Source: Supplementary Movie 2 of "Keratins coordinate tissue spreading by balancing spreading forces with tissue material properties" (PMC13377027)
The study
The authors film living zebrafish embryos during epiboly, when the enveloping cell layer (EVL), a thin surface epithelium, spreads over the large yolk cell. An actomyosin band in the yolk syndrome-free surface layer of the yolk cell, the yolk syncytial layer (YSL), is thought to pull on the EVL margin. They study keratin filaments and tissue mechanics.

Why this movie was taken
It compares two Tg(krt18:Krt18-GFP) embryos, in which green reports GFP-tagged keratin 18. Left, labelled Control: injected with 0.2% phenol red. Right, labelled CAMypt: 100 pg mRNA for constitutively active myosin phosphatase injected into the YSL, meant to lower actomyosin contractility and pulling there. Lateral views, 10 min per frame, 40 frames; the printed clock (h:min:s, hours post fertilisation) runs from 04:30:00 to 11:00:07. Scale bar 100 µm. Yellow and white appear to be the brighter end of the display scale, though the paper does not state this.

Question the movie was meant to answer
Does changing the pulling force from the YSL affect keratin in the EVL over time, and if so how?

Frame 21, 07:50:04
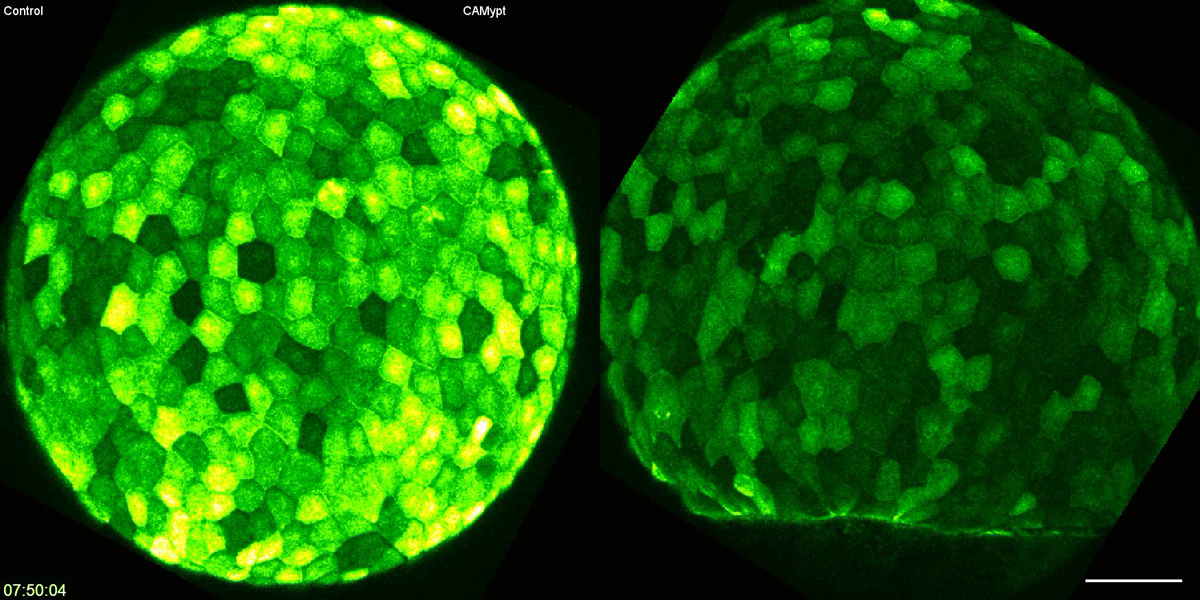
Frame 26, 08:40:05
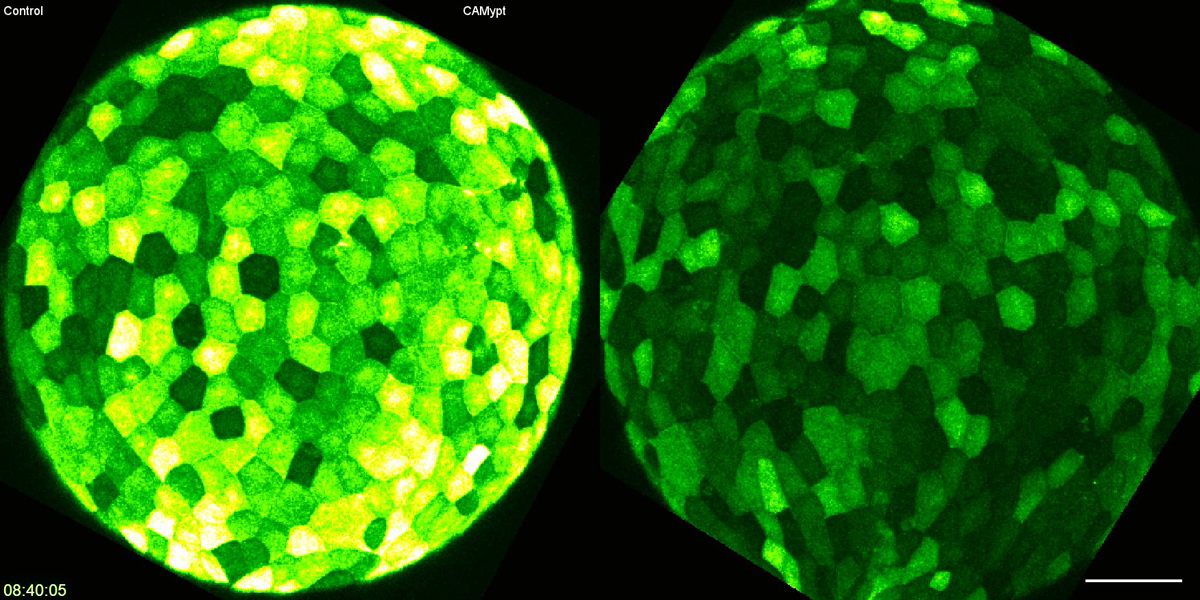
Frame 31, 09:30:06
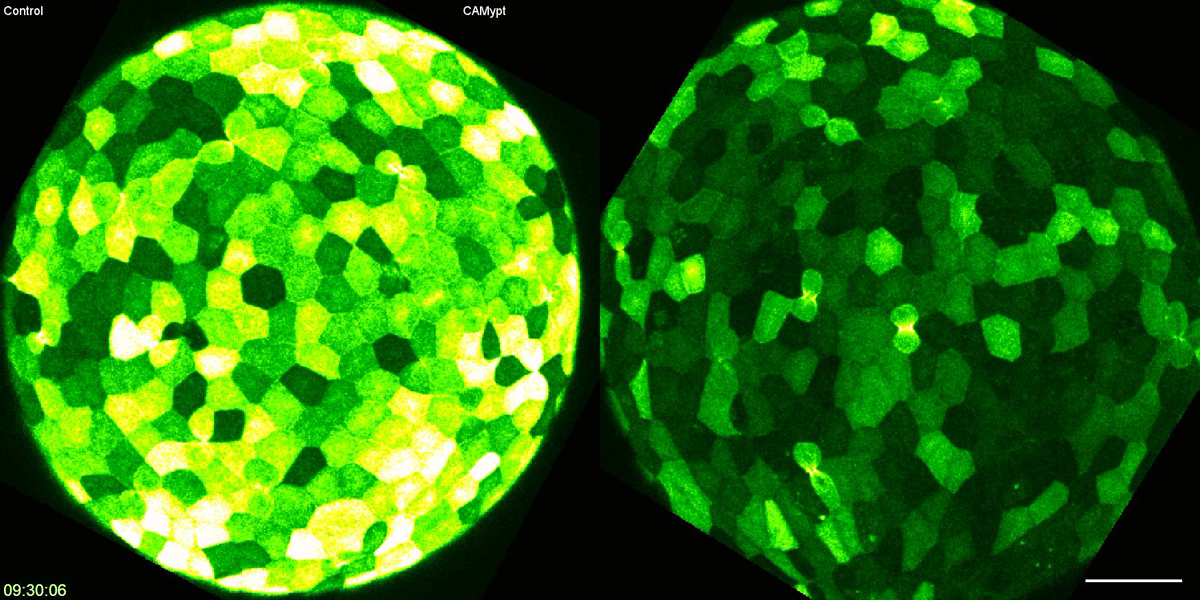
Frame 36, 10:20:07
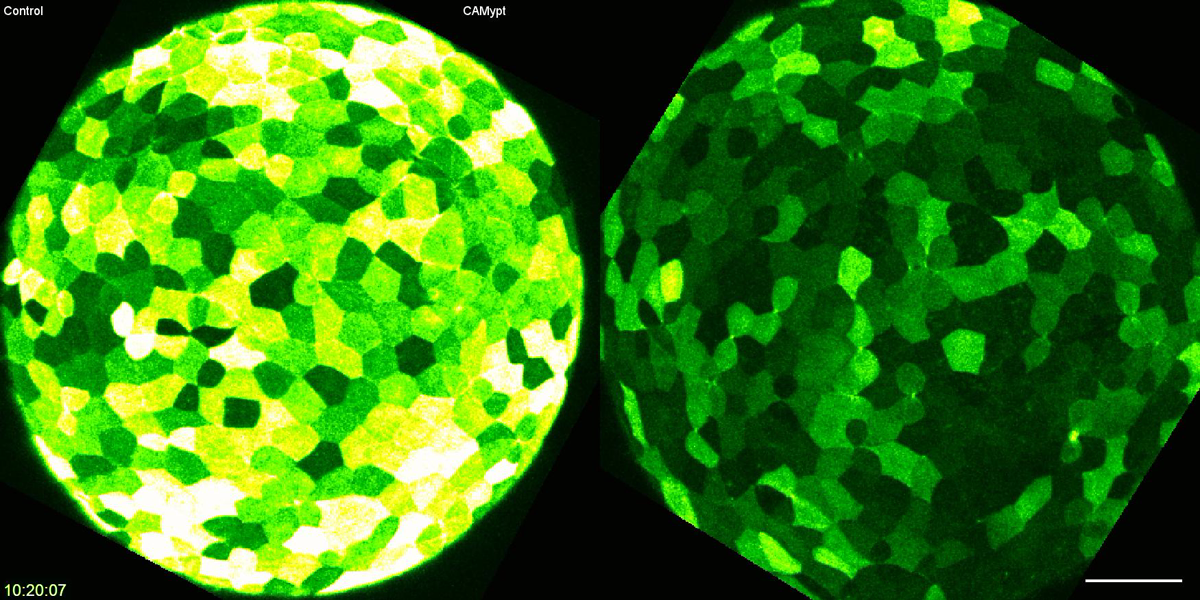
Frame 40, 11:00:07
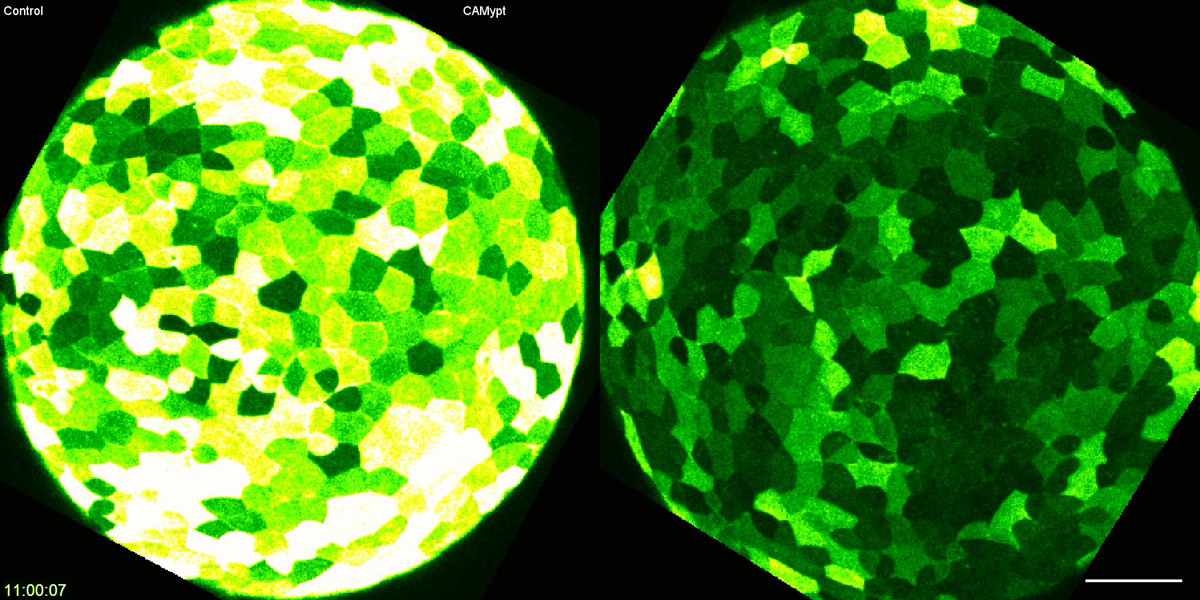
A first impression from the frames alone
Krt18 condenses at the waist of dividing EVL cells and disperses within about 20 to 30 min, even when the dividing cell is itself Krt18-poor. Seen: a polygonal cell becomes a dumbbell with a very bright waist within one 10 min frame, and the focus then fades. Star-shaped foci also mark the waist of Krt18-poor cells. Inference: for poor cells, much of the focus probably comes from neighbours drawn in with the furrow, so cytokinesis may transiently remodel keratin in the surrounding ring of cells. A simple geometric effect (membrane and cytoplasm piled up at a pinched neck) is the main alternative.

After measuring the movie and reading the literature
Keratin bunches at the waist of dividing cells
In 21 measured divisions of zebrafish embryo surface cells, tagged keratin was brightest at the pinching waist, and in the 13 cells where its fading could be followed cleanly it was nearly back to its starting level within about 20 minutes.

What cannot be settled comes first. No cytosolic, membrane or myosin marker was available for these cells, and the one second channel, Utrophin in Movie 8, rose 1.7-2.0 fold at the waist in 3 of 3 cells, much like Krt18 (1.4-2.1 fold, near display saturation). Cause and mechanism are untested.

What is seen is clear. As EVL cells become dumbbells, Krt18-GFP is brightest at the waist: 21 of 21 measured divisions, 1.9 to 3.9 times the daughter bodies. These were chosen partly for brightness, so they show that the effect is real, not how often it happens. In 13 of 13 CAMypt cells it drops to 0.48-0.68 in one frame and is within 27% of its starting level after two, about 20 min. In the 8 control and Movie 4 events the fall is shallower (0.71-0.91) and not interpretable beside bright cells. The effect recurs in 3 of 5 movies opened (Movies 4, 5, 8), in controls, CAMypt and CARhoA.

Whose keratin is it? For dividers brighter than their neighbours it is mostly their own: 24 of 26 CAMypt flanks face a dimmer cell, and spot brightness follows the divider (slope 1.04 +/- 0.12) far more than the neighbour (0.17 +/- 0.09). Poor cells, the ones the first reader asked about, are less clear. In 3 of 21 both neighbours are brighter and the origin cannot be told; in 5 dimmer than one neighbour, the darker side has the brighter spot in 1, the two are equal in 2, and the brighter side wins in 2. The pooled neighbour slope is small but not zero (0.10 +/- 0.04). So the reader's neighbour source is not the general rule, but is not excluded for poor cells.

A pure shape effect is less likely than filament gathering, but not excluded. The waist usually has two lobes with a dimmer middle, and in one control division of Movie 5 resolved filaments converge on two bright points beside a dark slit. A second Movie 5 division has converging filaments but no clear bright focus.

Filaments point at the neck in 3 of 3 Movie 5 divisions, including neighbour sectors (0.46, 0.66, 0.76). The null was searched less widely than the real centre, sectors had no separate null, and order persisted in one division, so this is only suggestive.

The only paper opened is the source. Its text and Fig. 2 do not describe this; other figure images and supplementary figures were not viewed. Intermediate filaments in cytokinesis are a known topic, so I rate this a new case of a known kind.

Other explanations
1. Focus comes mainly from neighbours (first reader). Still open for the 3 of 21 dividers dimmer than both neighbours; 2 of 5 mixed cells fit it. Against it as the general source: 24 of 26 CAMypt flanks have a dimmer neighbour, and slopes follow the divider. About 10% overall, 40% for poor dividers.
2. Geometric pile-up. The deciding test (cytosolic marker) was not available. For: projections of thin cells; Utrophin rose 1.7-2.0x at the waist in 3 of 3 Movie 8 cells against Krt18 1.4-2.1x, which by the first reader's own criterion counts towards geometry, though Utrophin is expected at furrows and Krt18 there is near display saturation. Against: dimmer middle (21 of 21, biased) and resolved filaments in one division. About 25% as main cause.
3. Debris above the sheet: under 3%; foci sit between two daughters.
4. Display artefact or repeated frames: under 2%; seen in unsaturated CAMypt cells and in other movies.
5. CAMypt effect: no; also in controls and CARhoA.

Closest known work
Nearest paper opened: PMC13377027 (source). Same cells and reporter; keratin rises and filaments converge under aspiration; no account of cytokinesis found. Left as new: the transient waist foci in dividing EVL cells and, less surely, radial order of keratin around the neck.
Abstract openings only, not opened: PMC8034978 (Rab25, EVL cytokinetic bridges, keratin not mentioned); PMC13558057 (star-like keratin bundling in stretched epithelia, not division); PMC6769829 and PMC12750452 (vimentin in mitosis or cytokinesis, other protein and cells).
Recalled leads, not checked: keratin changes in dividing cultured epithelial cells, furrow-specific intermediate filament phosphorylation, neighbour actomyosin responses to furrows. Six searches gave no direct report, but cover only titles and abstracts of open papers.

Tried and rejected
A loose peak detector gave 1,558 candidates, mostly not divisions; an earlier version returned nothing. Utrophin as geometric control: inconclusive and, read literally, against enrichment. Decay in control and Movie 4: uninformative. Radial order over time: kept in one control division (f12-f16), 0.67 to 0.49 to -0.26 in another (f10, f11, f13), and CARhoA 0.17, 0.72, 0.38 (f13, f14, f16), so no decay time is claimed. Not done: count of divisions without a focus.

